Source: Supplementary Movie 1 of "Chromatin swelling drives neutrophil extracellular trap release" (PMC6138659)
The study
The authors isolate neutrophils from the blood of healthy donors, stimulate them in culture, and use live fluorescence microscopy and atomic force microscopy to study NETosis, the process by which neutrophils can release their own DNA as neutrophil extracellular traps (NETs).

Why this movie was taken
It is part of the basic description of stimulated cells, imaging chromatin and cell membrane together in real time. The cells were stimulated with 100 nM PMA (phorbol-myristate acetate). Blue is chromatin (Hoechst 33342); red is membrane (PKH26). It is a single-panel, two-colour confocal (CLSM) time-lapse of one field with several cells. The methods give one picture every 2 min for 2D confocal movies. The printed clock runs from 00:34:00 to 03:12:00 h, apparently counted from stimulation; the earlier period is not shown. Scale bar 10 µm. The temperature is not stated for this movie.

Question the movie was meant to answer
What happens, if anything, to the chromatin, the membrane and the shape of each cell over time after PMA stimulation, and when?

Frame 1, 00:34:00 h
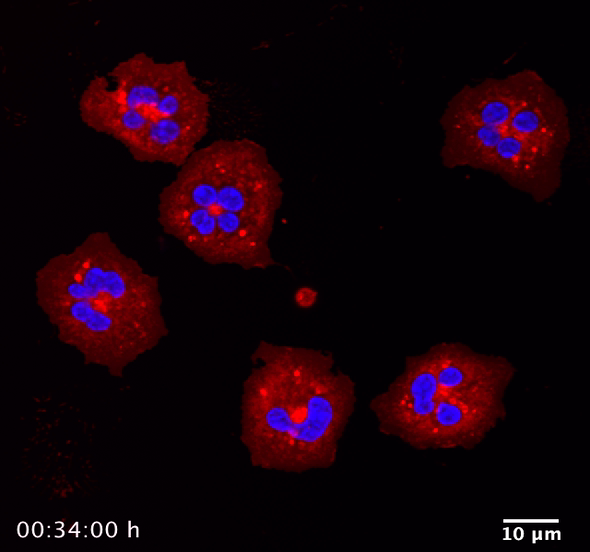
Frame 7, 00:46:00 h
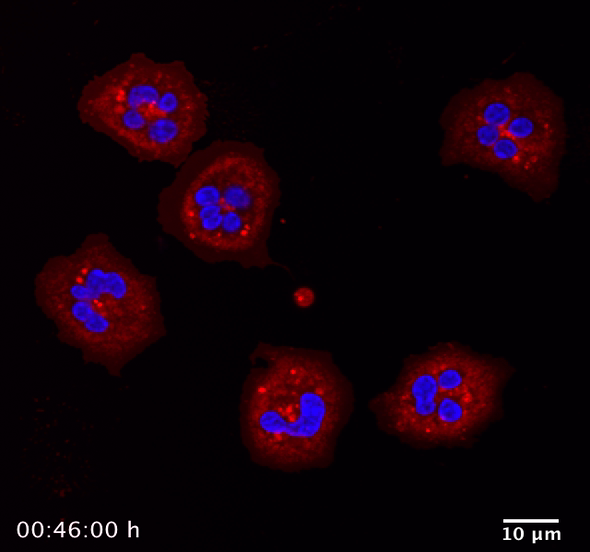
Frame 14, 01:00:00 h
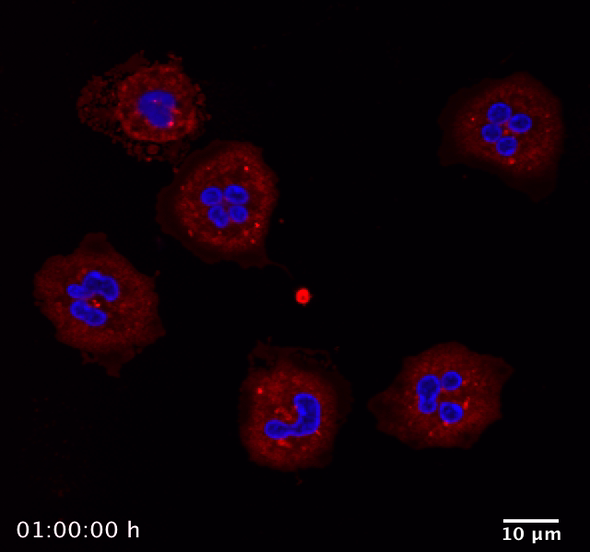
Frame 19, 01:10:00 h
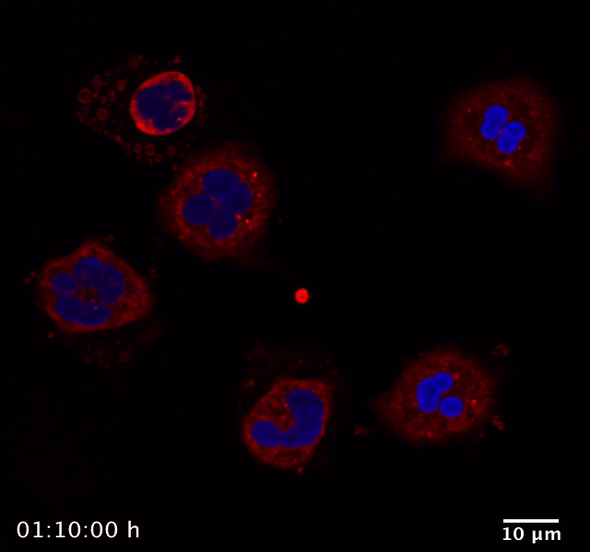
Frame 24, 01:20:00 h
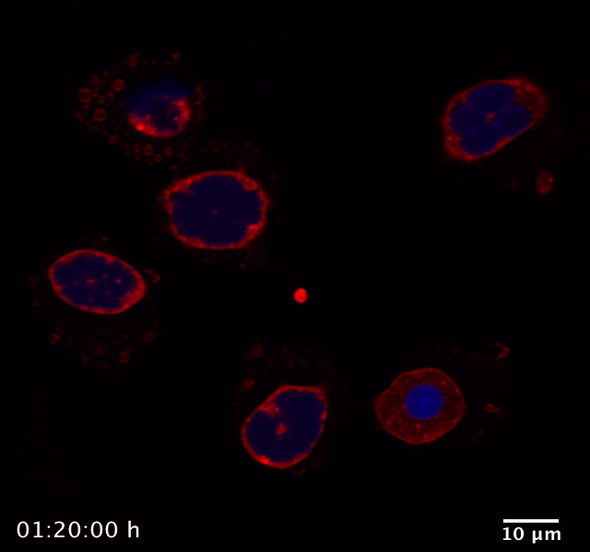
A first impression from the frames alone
Lobes lose their bright chromatin rim, become uniform and slightly smaller, and draw together just before they swell. Seen: at frame 14 the lobes have brighter borders and textured interiors. By frame 16 the central cell's lobes are smooth, round and slightly more compact, and by frame 19 they are greatly enlarged. The upper-right cell shows compact, converging lobes at frame 19 and swollen ones at frame 21. Inference: peripheral heterochromatin may detach from the lamina, or the lamina may soften, so the chromatin briefly relaxes inward before histone loss lets it expand. This could be a visible predictor of the irreversible phase. The lower-right cell appears to reach a similar compact state and wait there, which suggests that rim loss and swelling are separate steps.

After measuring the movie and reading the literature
Nuclear lobes turn smooth before they swell
In 5 of 6 stimulated neutrophils in one movie, the bright edge of the nuclear lobes faded and the DNA evened out shortly before the DNA swelled, and in one of them the smooth round nucleus waited about 38 minutes first; the cause was not tested.

What is missing comes first: no lamin was followed live, no unstimulated or low-light control was measured, and 3D data are too coarse for volumes. The cause is therefore untested.

A neutrophil nucleus is a chain of lobes with dense chromatin under the envelope. The first reader noticed that just before the DNA swells, the lobes lose their bright border, become even and slightly smaller, and draw together. The pixels bear this out. In 6 of 6 nuclei the Hoechst rim/core ratio climbs to a peak of 1.17-1.52 and then falls to about 1.0-1.1; in 5 of 6 this precedes growth in area, and in the lower-middle cell it coincides. The rim at frame 14 is thus a peak, not a resting state. Lobes converge in 4 of 4 nuclei with values.

Is it optical? Blurring earlier frames removes the rim but enlarges the nucleus, whereas the real one shrinks (4 of 4). The core brightens in 5 of 5, which bleaching cannot do. But the section total holds in only 2 of 5 and falls 14-27% in the other three, and edges soften slightly, so some loss from the focal plane is likely. Inward movement of chromatin is an inference.

The shrinkage is 13-33% in the confocal section but only 6% in widefield Movie 3 (45 cells; null 3%), with mean brightness up 13%. Widefield shows no change in texture or solidity, though it cannot resolve rims. Rounding of flat lobes would explain the difference, yet Movie 8 shows a clear rise in height in only 1 of 3 nuclei, after fusion. Some true compaction remains possible.

In one cell of six, the lower-right, the lobes merge by 01:14, the nucleus waits until 01:52, and its area goes from 37 to 88 square micrometres in one two-minute frame. Smoothing and swelling can be apart in time in that cell. Movie 8 has similar smooth round nuclei by eye.

A softened lamina is plausible: the authors' fixed cells show lamin B1 tearing at about 42 square micrometres, near these minima. Persistent bright seams in the fused nucleus argue against complete loss of peripheral chromatin.

The paper's text says P1 area stayed constant, but Fig. 1b plots the dip and Fig. 2d shows smooth nuclei at t1 from this movie. Figs 3-7 were not opened. Fuchs 2007, probably the closest earlier account, could not be opened. This is a real, timed case of a known kind; the waiting stage rests on one cell.

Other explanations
1. Focus change as cells round. For: lobes leave the plane (central f17), slight edge softening, section total falls in 3 of 5. Against: blur test, 4 of 4; Movie 8 projections. About 15% as the whole cause.
2. Bleaching or clipping. For: steady dimming, early clipping. Against: core brightens in 5 of 5 while the rim/core ratio falls. Below 5% for rim loss; about 25% as contributor to rim build-up. Light or Hoechst effects on the cell: not tested.
3. True compaction of chromatin (the first reader's 'relaxes inward'). For: mean intensity +13% in widefield, area below null. Against: median area loss only 6%, with just 24% of 45 cells losing more than 10%; total also rises 6%. About 25% as main contributor to area loss.
4. Lobes merely overlapping. Fits late fusion; does not fit rim loss in still-separate lobes (central f16-18). Below 5%.

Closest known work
Nearest opened: PMC6138659 (source). Same: shows smooth nuclei at t1 and plots the area dip. Differs: does not describe or measure rim sharpening and loss, or one cell's wait.
PMC10418979 (opened): fixed stages after PMA/A23187, swelling and loss of segmentation; no rim-loss stage in the passages read.
PMC9813678 (opened): expansion microscopy, histone H1 at lamina-associated border zones; no live timing.
PMC2063942 (Fuchs 2007; tried, unavailable): from memory, loss of lobes and of eu-/heterochromatin distinction in PMA NETosis; probably the closest prior statement, unchecked.
PMC7132277 (Thiam 2020; tried, unavailable): title only.
Left as new: the timing (rim peak, then loss, then swelling) and one waiting nucleus.

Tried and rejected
Defocus as whole cause (4 nuclei). Bleaching as cause of rim loss (but section total is conserved in only 2 of 5). Widefield Movie 3: interior CV flat at 0.11-0.12 and solidity flat at 0.91-0.92, so neither smoothing nor convergence was detected there; rims are not resolved, so the CV negative does not count against the finding, but it gives no support. Movie 8 volume: area x height unusable (1 um z-steps, stripes, neighbouring cells in boxes). First tracking script failed, redone; tracks that left their window were cut short. Movie 8's 36 frames per time point is inferred from the rotation period.

